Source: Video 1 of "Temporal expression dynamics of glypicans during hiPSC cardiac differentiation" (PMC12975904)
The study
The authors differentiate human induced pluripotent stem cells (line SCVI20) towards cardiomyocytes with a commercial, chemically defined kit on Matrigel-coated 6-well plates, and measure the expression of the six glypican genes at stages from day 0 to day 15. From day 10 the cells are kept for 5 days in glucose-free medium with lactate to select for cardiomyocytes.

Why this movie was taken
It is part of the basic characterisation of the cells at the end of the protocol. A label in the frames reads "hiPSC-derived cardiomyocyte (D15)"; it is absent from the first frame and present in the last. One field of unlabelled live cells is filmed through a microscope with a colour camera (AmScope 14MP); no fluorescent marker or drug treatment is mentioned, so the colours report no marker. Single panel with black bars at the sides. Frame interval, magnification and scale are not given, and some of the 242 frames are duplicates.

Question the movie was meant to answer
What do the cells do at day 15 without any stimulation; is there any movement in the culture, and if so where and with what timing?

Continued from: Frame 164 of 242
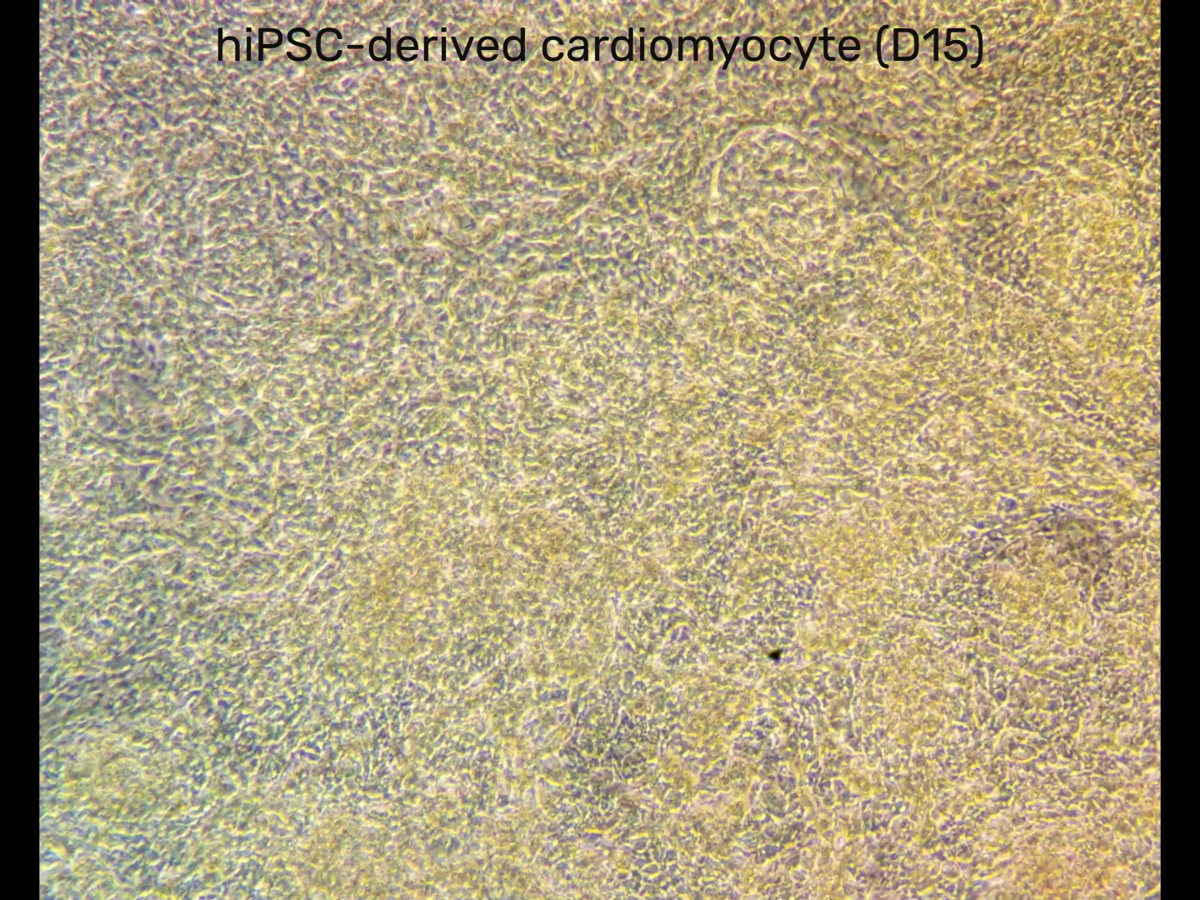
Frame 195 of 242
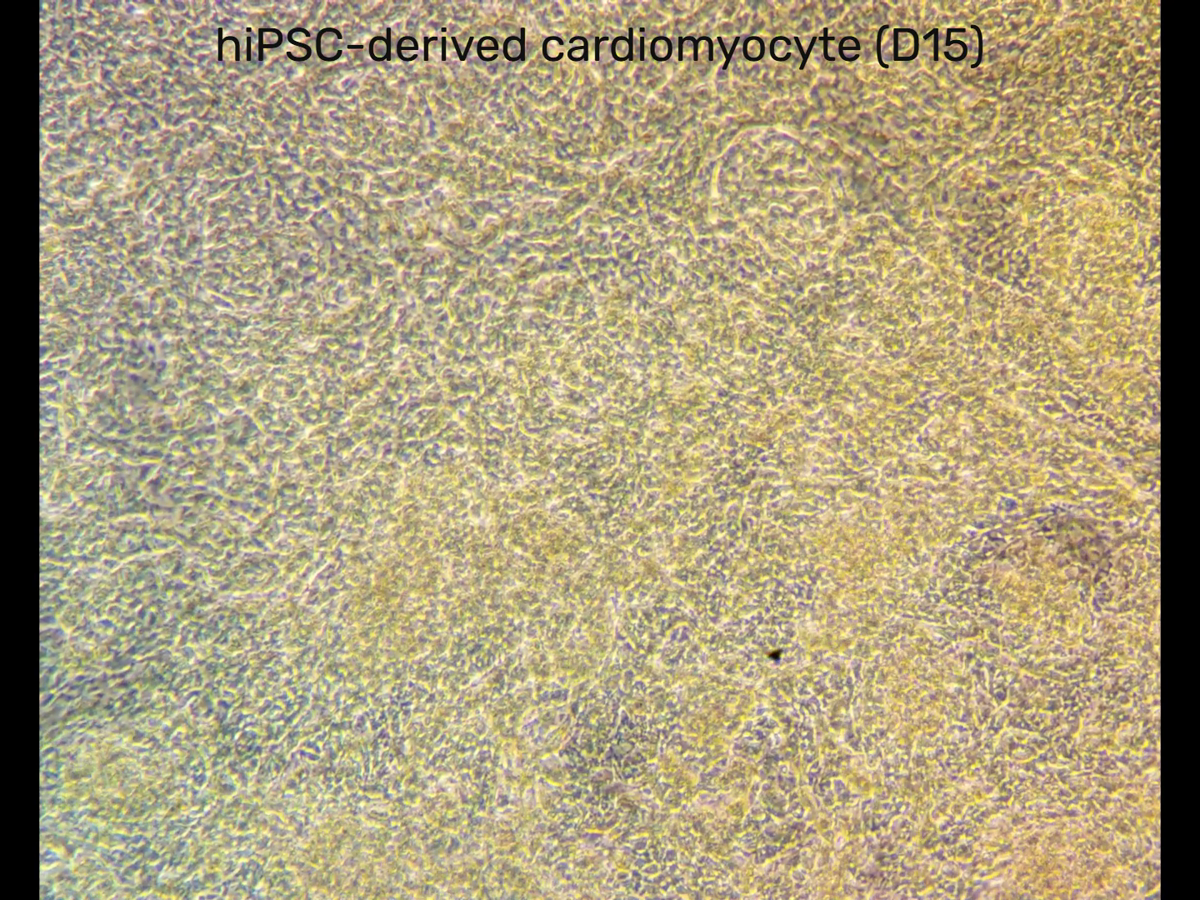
The tissue completes another beat with the same timing and leaves its resting architecture unchanged. The dark patch regains its arch by about frame 169, and the layer is in its quiet phase by frame 179, apart from the slow drift. Fast movement begins near frame 181 at the usual margin. By frame 185 the cells beside the particle have shifted and the fine strand has faded while the arch persists; the patch narrows by frames 188-190. Frame 195 closely matches frame 164, 31 frames earlier.

The patch lags its neighbours by roughly 2-3 frames in both shortening and recovery. Its own cells also converge, reducing the patch's area by about 5%. If they were only tugged, they should stretch or shift and return with their neighbours. Both facts favour a later contraction of its own, probably triggered through gap junctions, although slow recoil of thick tissue could add to the recovery lag.

Regions across the field contract once in each cycle at their usual delay, so the layer appears coupled one-to-one. The steady period gives no sign of a drifting pacemaker.

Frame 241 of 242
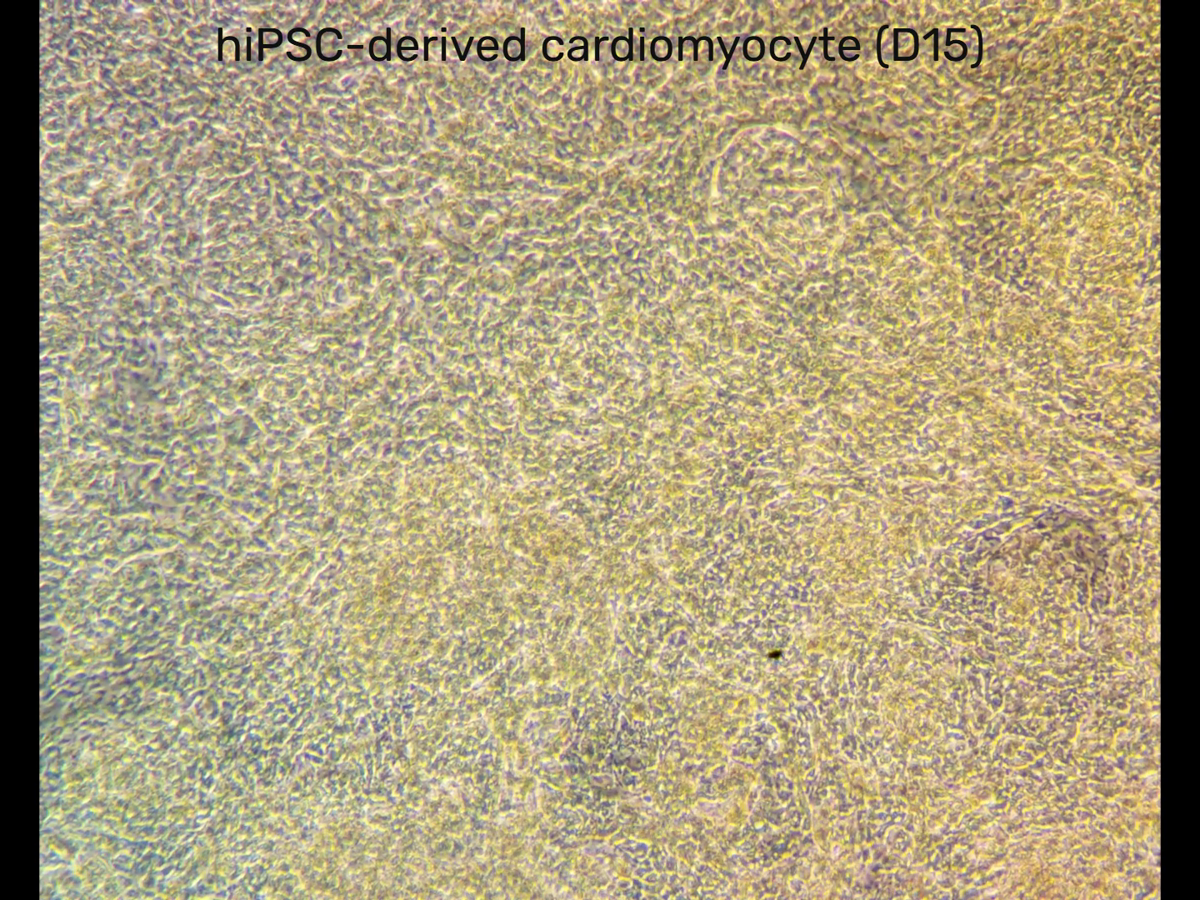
The tissue completes one more beat on schedule and ends the movie at the close of its quiet phase, so rhythmic contraction is sustained throughout. Fast movement starts near frame 212 at the usual margin. By frame 215 the cells beside the particle have shifted while the arch persists, and the dark patch narrows by frame 219. Frame 226 repeats the state of frame 195. The arch returns by about frames 233-237. In the last few frames the cells around the particle and patch again drift slowly toward the starting margin, as before earlier beats.

With no stimulus mentioned, this constant period and order implies working automaticity, excitation-contraction coupling and relaxation, probably paced from one stable site at or beyond that margin. Cells across the field, in mid-field islands and beyond the patch contract in every cycle after fixed delays, so they are probably coupled cardiomyocytes. The tissue between these regions hardly shortens. It may be weakly contractile, firmly anchored or non-cardiac, and motion cannot reveal the culture's purity or subtype.

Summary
A layer of hiPSC-derived cells contracts rhythmically without any described stimulus. The likely cycle, known from other hiPSC-cardiomyocytes, is spontaneous depolarisation, calcium entry through L-type channels, release from and reuptake into the sarcoplasmic reticulum (PMC3069979), myosin-driven shortening and elastic recoil. Only the mechanical result is visible here.

The movie opens during a beat. Seven more follow, with fast movement beginning near frames 27, 58, 89, 120, 151, 181 and 212. Each crosses the layer in the same order. Movement starts at the field margin beyond the particle, on the side away from the curved ridge. It reaches the cells beside the particle about 3 frames later and the dark, probably thicker patch about 5 frames later. Cells across the field shorten at nearly the same time as the patch, then small mid-field islands. Cells beyond the patch on the ridge side, and those farthest from the starting margin, follow about 12 frames after onset. The patch is most contracted about 10 frames after onset and has its arch back by about 18-22. Each region's excursion repeats from beat to beat and the resting pattern returns, so the architecture survives repeated loading.

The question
The cells move spontaneously and periodically, about once every 31 frames. Motion occurs across the whole field but is uneven. Shortening is strongest around the particle and patch and in a second region across the field (locally up to about 9-10% in area), weaker in mid-field islands and beyond the patch on the ridge side (about 3%), and slight elsewhere. Even tissue at the curved ridge shifts with every beat, about a quarter as far as the cells beside the particle.

The movie therefore answers whether, where and in what order movement occurs. Timing is relative: without a frame interval, and with duplicates, no beats per minute or conduction speed can be given. Contraction supports functional, coupled cardiomyocytes, but not their purity or subtype.

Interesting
1. Contraction travels: about 12 frames of a 31-frame cycle separate the first and last regions, in the same order every beat. Excitation may spread slowly from a pacemaker at or beyond the starting margin, or excitation-contraction delays may differ between regions. In another hiPSC-cardiomyocyte sheet, excitation crossed in one direction while contraction began at several sites (PMC7511828). I am confident of the mechanical order but not its cause. Voltage or calcium imaging with motion tracking, with and without a myosin inhibitor such as blebbistatin, would separate these.

2. The tissue creeps between beats. It first settles after recovery. Then, about 5 frames before fast movement, the cells around the particle and patch drift toward the starting margin. The settling could be viscoelastic recoil or residual calcium-dependent tension. The drift may be a pull from tissue already contracting outside the field. I am confident of both motions and unsure of their sources. A wider field, with simultaneous calcium and traction-force measurement, would test this.

3. Strong shortening is confined to separate regions although the layer is continuous, and tissue between them is only shifted or slightly stretched (about 1%). Those intervening cells may be non-cardiac, weakly contractile, or active but mechanically restrained. The fixed delays suggest that excitation still crosses or bypasses them. I am fairly sure of the unevenness and not of its cause. Wide-field calcium imaging, then staining the same field for cardiac troponin T, connexin-43 and vimentin, would distinguish them.

